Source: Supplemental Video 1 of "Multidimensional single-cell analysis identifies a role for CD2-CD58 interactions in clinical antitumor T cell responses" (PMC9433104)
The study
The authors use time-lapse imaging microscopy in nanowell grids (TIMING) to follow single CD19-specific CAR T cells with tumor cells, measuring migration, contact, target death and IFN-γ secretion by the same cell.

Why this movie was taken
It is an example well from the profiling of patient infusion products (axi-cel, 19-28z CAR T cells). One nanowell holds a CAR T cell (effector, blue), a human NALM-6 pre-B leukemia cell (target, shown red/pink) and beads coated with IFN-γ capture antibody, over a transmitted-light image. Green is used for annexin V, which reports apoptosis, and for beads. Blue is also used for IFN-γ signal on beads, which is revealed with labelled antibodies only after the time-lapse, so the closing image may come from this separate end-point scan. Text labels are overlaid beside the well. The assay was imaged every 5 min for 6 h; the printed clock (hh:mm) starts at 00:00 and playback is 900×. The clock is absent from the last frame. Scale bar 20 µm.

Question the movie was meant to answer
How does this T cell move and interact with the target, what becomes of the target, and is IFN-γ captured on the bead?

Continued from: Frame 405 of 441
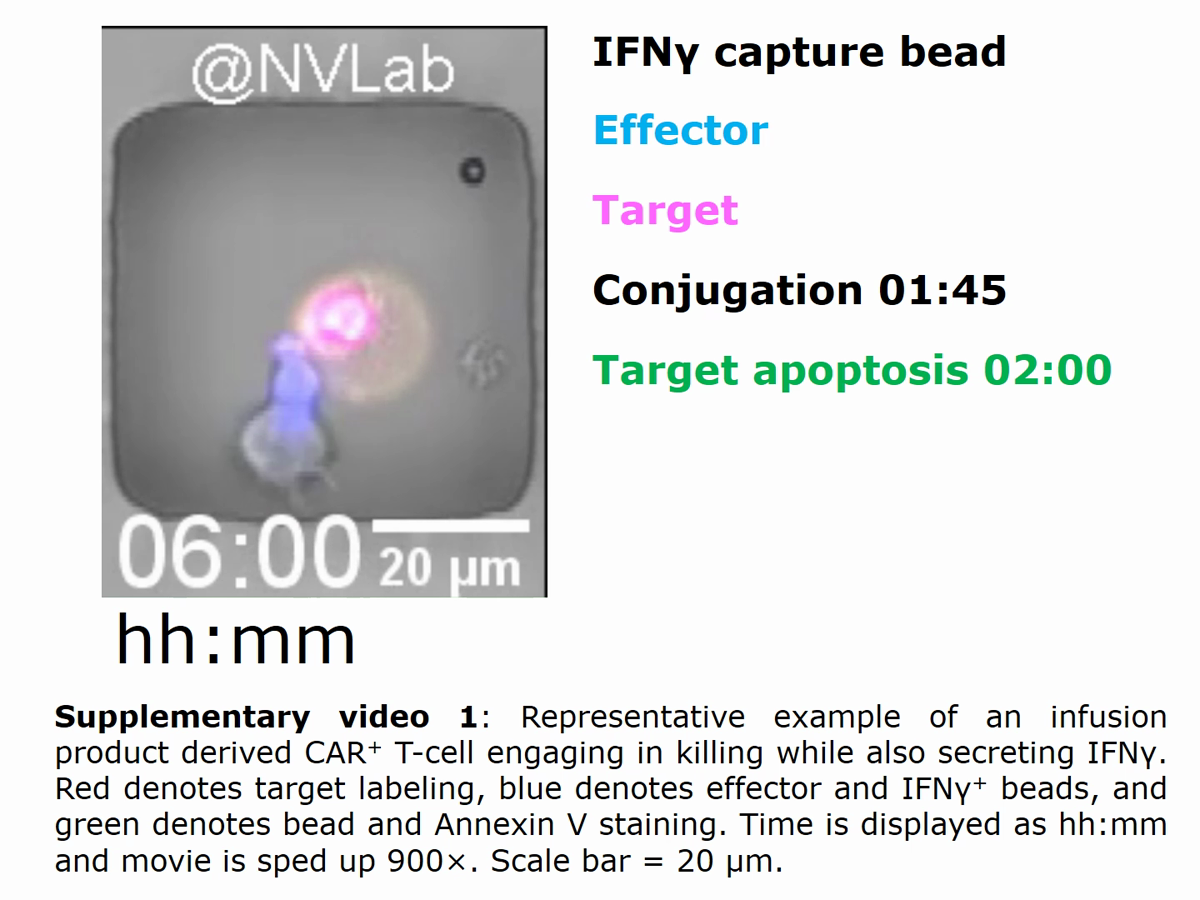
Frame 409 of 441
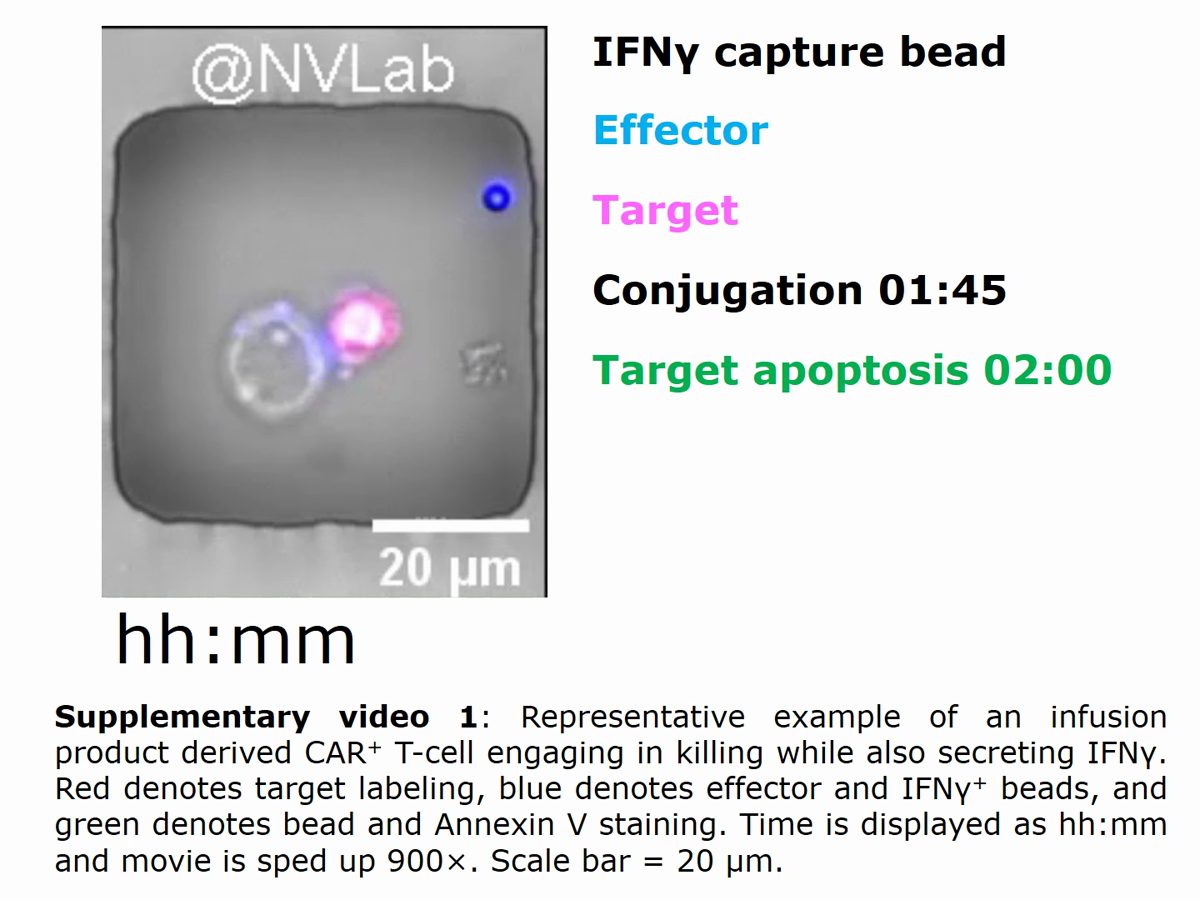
The CAR T cell has both killed its target and secreted IFN-γ. The capture bead, which showed no such signal during the time-lapse, is now strongly IFN-γ positive in what is probably the separate, antibody-stained end-point scan. The T cell is the likely source, because it is the only effector in the well and pre-B leukemia cells are not expected to make IFN-γ; nanowells of this kind are open above, so some spill from neighbouring wells cannot be ruled out from one well. The bead lies about 35 µm from the presumed T cell and 24 µm from the target, so the cytokine probably reached it by diffusion. The bead integrates secretion, so its signal cannot show when release began or whether the prolonged contact raised it; CAR signalling from this target is the likely trigger, but some earlier secretion cannot be excluded.

The NALM-6 cell's label is now compact, about 9 µm across, and its earlier blister is not evident in place. The adjoining pale, round body, about 13 µm across with patchy effector dye at its rim, is probably the T cell, though a displaced blister is possible. With no clock and intervening handling, its viability now is uncertain.

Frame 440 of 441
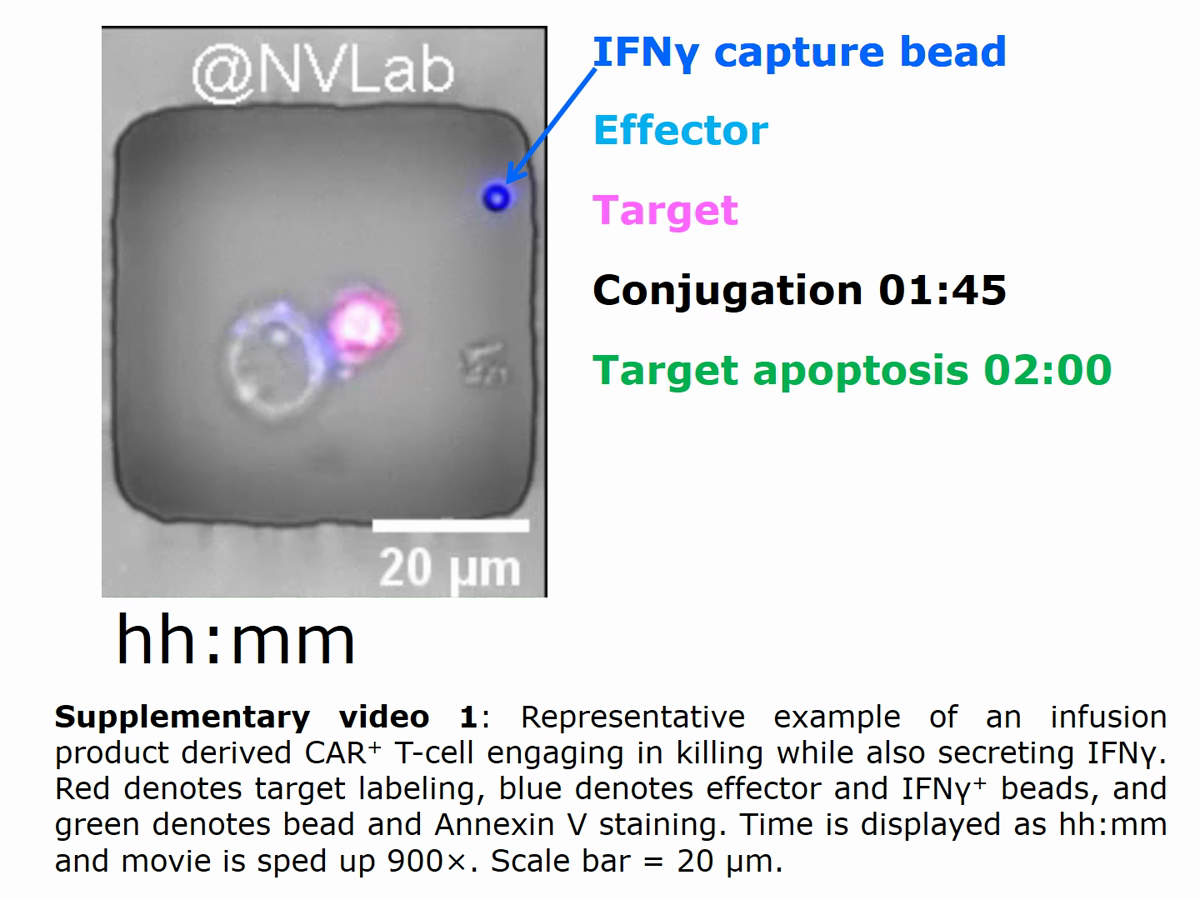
The CAR T cell, leukemia cell and bead are unchanged because this is the same end-point image held on screen, so it adds no evidence about continued contact or viability. The authors' new arrow confirms that the sphere is the IFN-γ capture bead and that they score it positive. The bead touches neither cell, so diffusion still explains the capture.

Together, the record shows one patient-derived T cell that crawled intermittently, overlapped its target by 01:40, was scored as conjugated at 01:45, triggered annexin V exposure in its target within 15 to 20 minutes, and stayed attached through 06:00 despite repeated attempts to leave. It therefore probably combined fast killing, likely granule-mediated, with slower CAR-induced cytokine synthesis. One well cannot show whether prolonged attachment promoted secretion, or how common this dual function is in the infusion product.

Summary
A 19-28z CAR T cell kills by binding CD19, which in other work triggers a synapse, rapid perforin/granzyme delivery and slower cytokine synthesis. Here the T cell alternated between rounded pauses and crawling at about 2 to 3.5 µm/min, in a path consistent with undirected search. It overlapped the NALM-6 cell, out of focus, at 01:40 and was scored as conjugated at 01:45. The target lost its smooth outline by 01:50 and exposed phosphatidylserine, reported by annexin V, by 02:00. Its label then gathered on one side, leaving a pale annexin V-positive region, probably a blister, while the cell grew from about 12 to 15 µm across by 02:15 and to 16-17 µm by about 03:30, without evident full lysis. From 02:05 the T cell loosened its contact and repeatedly repolarized, stretched to as much as 22-25 µm and recoiled, sometimes pivoting with its target and sometimes moving around it, yet was still attached at 06:00. The end-point image shows IFN-γ on the distant bead. Killing was therefore fast enough to suggest granules, while the T cell remained viable and motile during the time-lapse.

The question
The movie answers most of the question clearly. The T cell moved intermittently (frames 1-92), overlapped the target by 01:40 and formed a scored conjugate at 01:45 (frame 92), and stayed attached through 06:00 (frame 405). The target became annexin V positive by 02:00 (frame 168) and stayed so (frames 227, 348). IFN-γ was captured on the bead (frames 409-440), and this T cell, the only effector in the well, is the likely source, though such wells are open above. The answer is partial on mechanism and timing: granules and CAR signalling are unlabelled, and the bead reports only cumulative secretion, so neither its start nor its dependence on this target is shown. The end-point image also cannot establish T cell viability.

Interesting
1. The T cell stayed tethered for four hours after target apoptosis, despite vigorous attempts to leave. This is unexpected, since CD28ζ CAR T cells formed brief, highly lethal contacts elsewhere, with attachment falling by 40 min [PMC11721525]. Residual CAR-CD19 or integrin adhesion may hold it, delaying serial killing or prolonging cytokine signalling. The attachment is certain through 06:00; its cause is a guess. LFA-1 blockade, CAR-affinity variants and calcium imaging across many wells would test this.

2. The dying target kept a large pale region with little of its label for hours, and widened over the first 90 minutes. This could be a stable blister formed as cytoplasm contracted, or swelling after perforin damage; the continued widening makes water entry more plausible. I am confident of the segregation and growth but not their origin. A membrane dye, propidium iodide, and caspase or ROCK inhibitors would separate these.

3. The target deformed within five minutes of scored contact, about ten of first overlap, and before visible annexin V. Early cortical contraction or T cell pulling could explain it. Annexin V appeared 15 minutes after scored conjugation, against 45 to 150 minutes for HBL-1 lymphoma targets in this paper's other 19-28z example wells. The order is fairly sure at 5 min sampling, but rests on one cell. Faster imaging with caspase and calcium reporters, plus perforin-deficient T cells, would test it.

